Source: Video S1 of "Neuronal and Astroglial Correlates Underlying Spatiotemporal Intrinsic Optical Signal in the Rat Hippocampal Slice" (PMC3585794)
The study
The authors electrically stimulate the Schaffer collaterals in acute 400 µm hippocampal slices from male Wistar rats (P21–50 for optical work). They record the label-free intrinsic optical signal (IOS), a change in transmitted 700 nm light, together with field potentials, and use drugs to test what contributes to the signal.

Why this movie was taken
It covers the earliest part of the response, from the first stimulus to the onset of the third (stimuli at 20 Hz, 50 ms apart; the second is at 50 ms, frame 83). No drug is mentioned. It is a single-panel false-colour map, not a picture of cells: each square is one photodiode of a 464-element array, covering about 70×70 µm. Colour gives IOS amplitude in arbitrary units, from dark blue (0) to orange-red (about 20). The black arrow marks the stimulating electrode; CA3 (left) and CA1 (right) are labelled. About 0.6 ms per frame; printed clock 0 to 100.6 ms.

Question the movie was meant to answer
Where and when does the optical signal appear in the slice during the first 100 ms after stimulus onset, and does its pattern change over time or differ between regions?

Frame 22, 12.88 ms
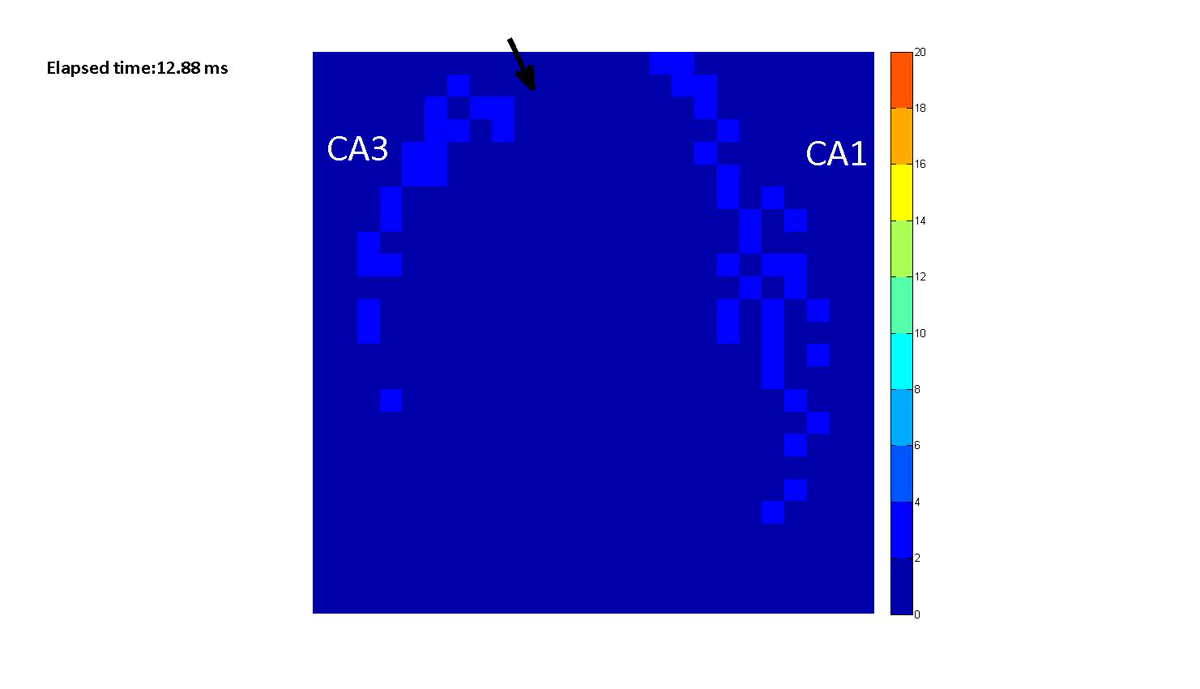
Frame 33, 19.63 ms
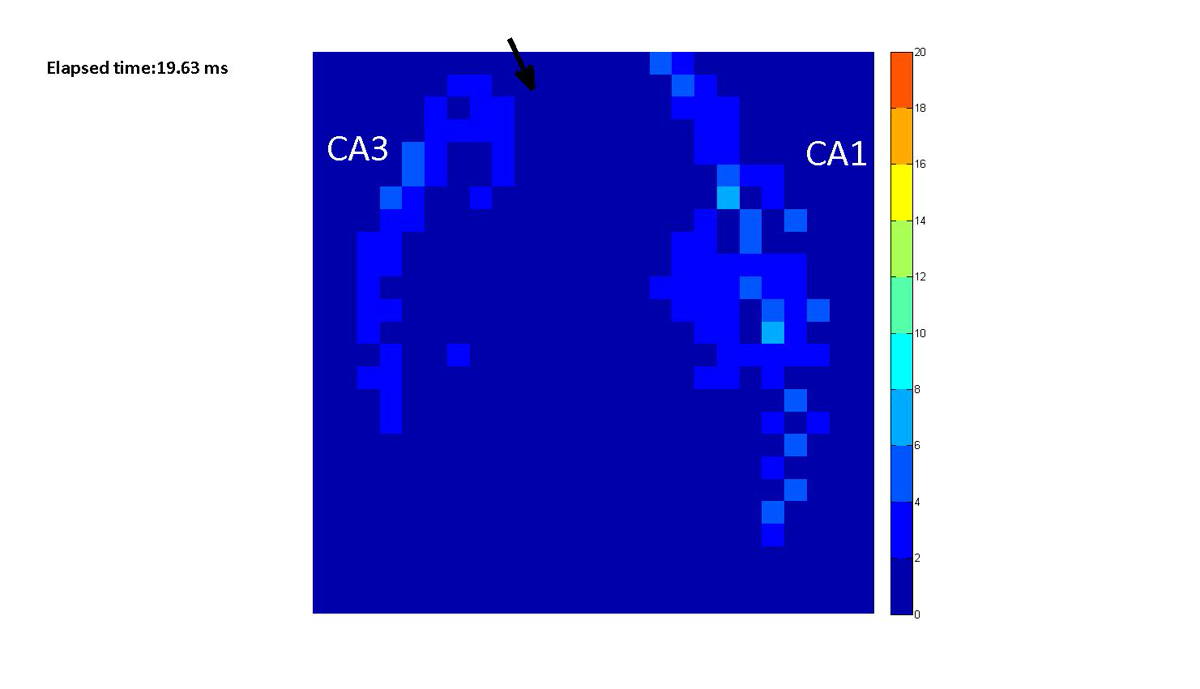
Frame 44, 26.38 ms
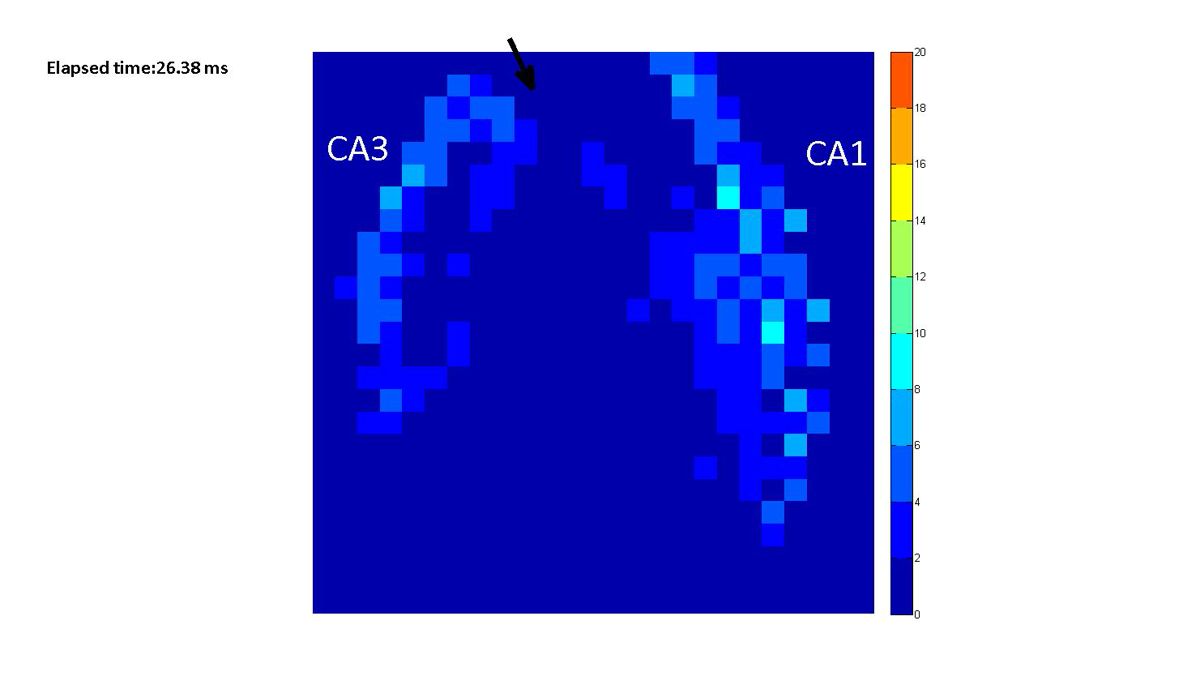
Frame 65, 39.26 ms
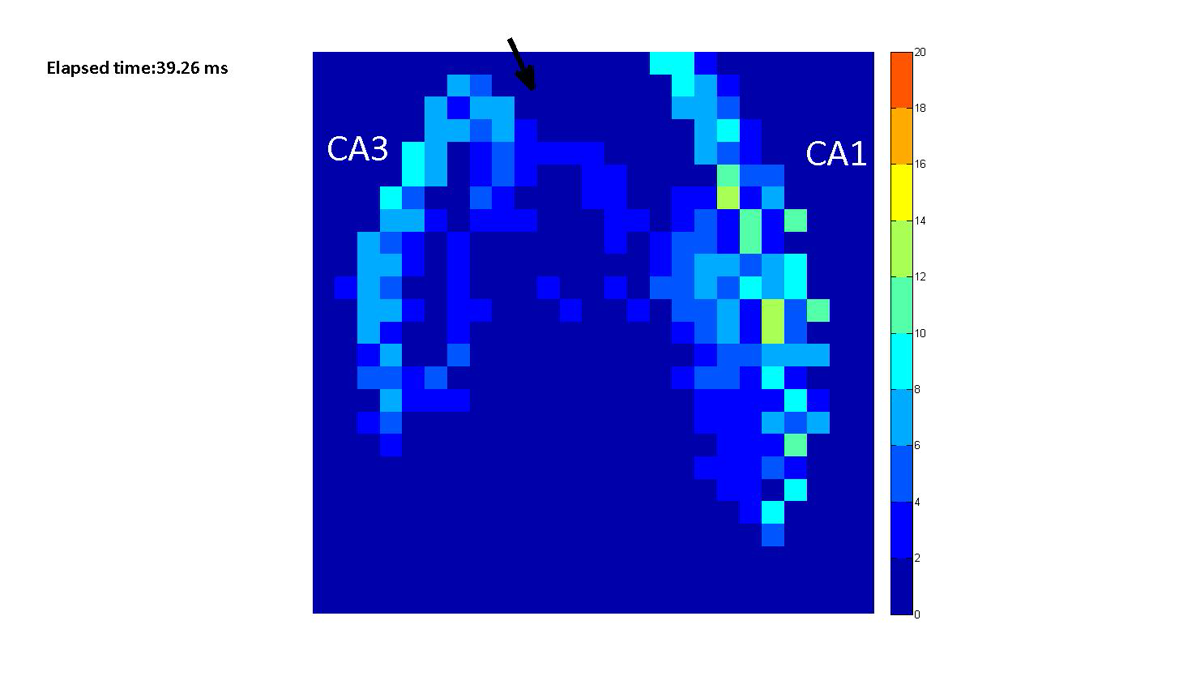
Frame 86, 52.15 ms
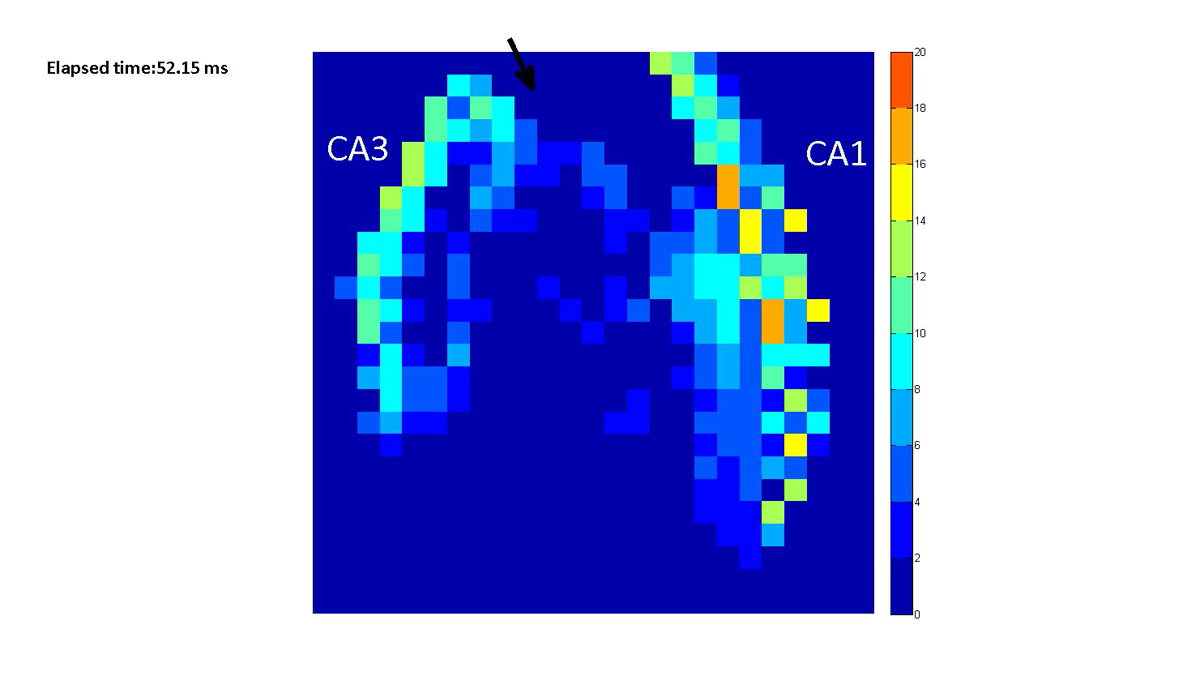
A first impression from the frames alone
One time course multiplied by a fixed spatial map describes the first tens of milliseconds. Seen, using interpolated crossing times: CA3 stays at about 0.74–0.78 of leading CA1 from 8.6 to 53 ms, and the best inner CA1 site stays near 0.55. The growing CA3 delay therefore needs no late start; it is what a weaker copy of the same curve gives. This is surprising because directly driven axons, probable backward CA3 firing, CA1 synapses and inhibition should have different kinetics. Inference: a shared slow step such as ion-coupled water entry may set the kinetics everywhere, or a common processing or optical factor may impose them. The summary's longer movie reports that this shared course later breaks down, so the moment of departure could reveal a second process.

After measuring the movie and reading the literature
Smoothing probably gives early optical curves one shape
In one rat brain-slice movie, 93 of 98 early-brightening spots grow by nearly the same factor between 20 and 50 ms, but the curves look heavily smoothed in time, so the shared shape says little about what the cells are doing.

The needed tests, raw photodiode traces and drug movies, are unavailable. What follows concerns one displayed recording.

When the Schaffer collaterals are stimulated, the slice passes more light, which the authors attribute mainly to cell swelling. The first reader saw CA1 and CA3 sites following one curve that differs only in size.

That holds for early risers. Of 98 sites that brighten by 20 ms, 93 grow by the same factor, within 5%, between 20 and 50 ms. Leading CA3 sites (5,4) and (6,3) stay at 0.75-0.77 of leading CA1, and the best inner CA1 site at 0.47-0.51. Amplitude-matched sites show no detected difference in shape between fields. CA3's growing lag is thus what a weaker copy gives, close to the detection-limit explanation the paper offers for why pyramidal sites appear first.

The rule is narrow. A tiny second component exceeds the null, and by 80 ms CA3 has grown slightly faster than inner CA1. All 5 measurable sites that start after 60 ms accelerate too quickly for the common curve. Of 295 sites active later, 65 stay below the first colour step throughout. In Video S2, apparently the same recording, the inner-to-leading CA1 ratio rises from 0.48 at 120 ms to 1.0 near 420 ms.

The shared shape is also weak evidence about mechanism. The map takes 1,330 upward steps and none back. None of 50 sites nearly doubles its slope after the second stimulus. In Fig. 2A traces appear to turn up before the stimulus bar, by eye 40-50 ms in CA1 and less in CA3. These are signs of two-sided smoothing. The 2013 Methods do not state it; the group's 2015 paper on the same array does, as second-degree local regression. Simulated unsmoothed responses miss the common curve by at least 15%, while smoothing over roughly 200-600 ms brings the mismatch to 4-7%. Under the best of those filters an extra 10 ms delay alters the ratio by only 0.6-3%, instead of 78% unsmoothed. Regional differences of about 3% at 50 ms are present, so delays of several milliseconds could be hidden.

My judgement (0.7) is that smoothing and a short window mainly produce the common curve. That smoothing was applied here is inferred; its window is unknown, the model tissue response is assumed, and a gently summing real response was not simulated. A shared water-entry step remains untested, not refuted. The unsmoothed traces with their 200 ms baseline would decide.

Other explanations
1. One shared slow cellular step (for example ion-coupled water entry) sets early kinetics. About 0.2 as the main cause. For: slow responses summed over pulses would look alike early, and 93 of 98 early pixels agree. Against: apparent pre-stimulus rise; the regions diverge within 100-200 ms. Untested: no drug movie; Figs 3-5 show drug effects on amplitude and whole-slice slope, not on regional early kinetics.

2. Selection: only early risers cross the levels. About 0.6 as a contributor. For: 65 of 295 active pixels silent to 100 ms; a CA1 radiatum trace in Fig. 2A stays flat or dips until about 100 ms after the bar starts (by eye). Against: it does not explain why CA1 rim and CA3 match.

3. Local optical gain multiplies one response. About 0.3 as a contributor to amplitudes. It does not set the shape or timing. Untested.

4. Colour-step or video-compression artefact. Below 0.05: ratios hold to 1-2% at the leading sites over many levels.

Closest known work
Nearest: PMC3585794 (source, opened). Same data; gives the threshold explanation and the later regional differences. Left over: the numerical statement that early sites share one curve.

PMC4455916 (opened, parts read): same group and array. Repeats the detection-limit explanation, maps 50% delays, and states second-degree local-regression smoothing. No separability test. This paper explains much of the leftover.

PMC6435742 (opened, passages read): separates faster scattering and slower absorption IOS in epileptiform cortical slices with a 100 s moving average. Far slower scale.

Five searches (open-access titles and abstracts) found no separability test of slice IOS in the first 100 ms. What remains new is a property of the displayed curves, not an established biological result.

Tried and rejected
- Colour steps as the source of the constant ratios: rejected.
- A shape difference among bright sites to 12 a.u.: none detected after matching amplitude.
- Strict rank one: rejected, component 2 exceeds the null about 12-fold though tiny.
- Positive control: the same approach detects change in Video S2, where residual power against the 120 ms map rises from 2% at 180 ms to 18.5% at 480 ms and SVD component 2 is 1.1%. Part of this reflects a wider window and coarse colours.
- Unsmoothed simulated response: rejected within the tested family, best mismatch 15%.
- Exact smoother: not identified; several fit alike.
- Earlier simulations in checks were superseded by a check, which uses weighted local regression and more response speeds.
- Raw-data SVD, unsmoothed baseline and drug separation: cannot be run here.

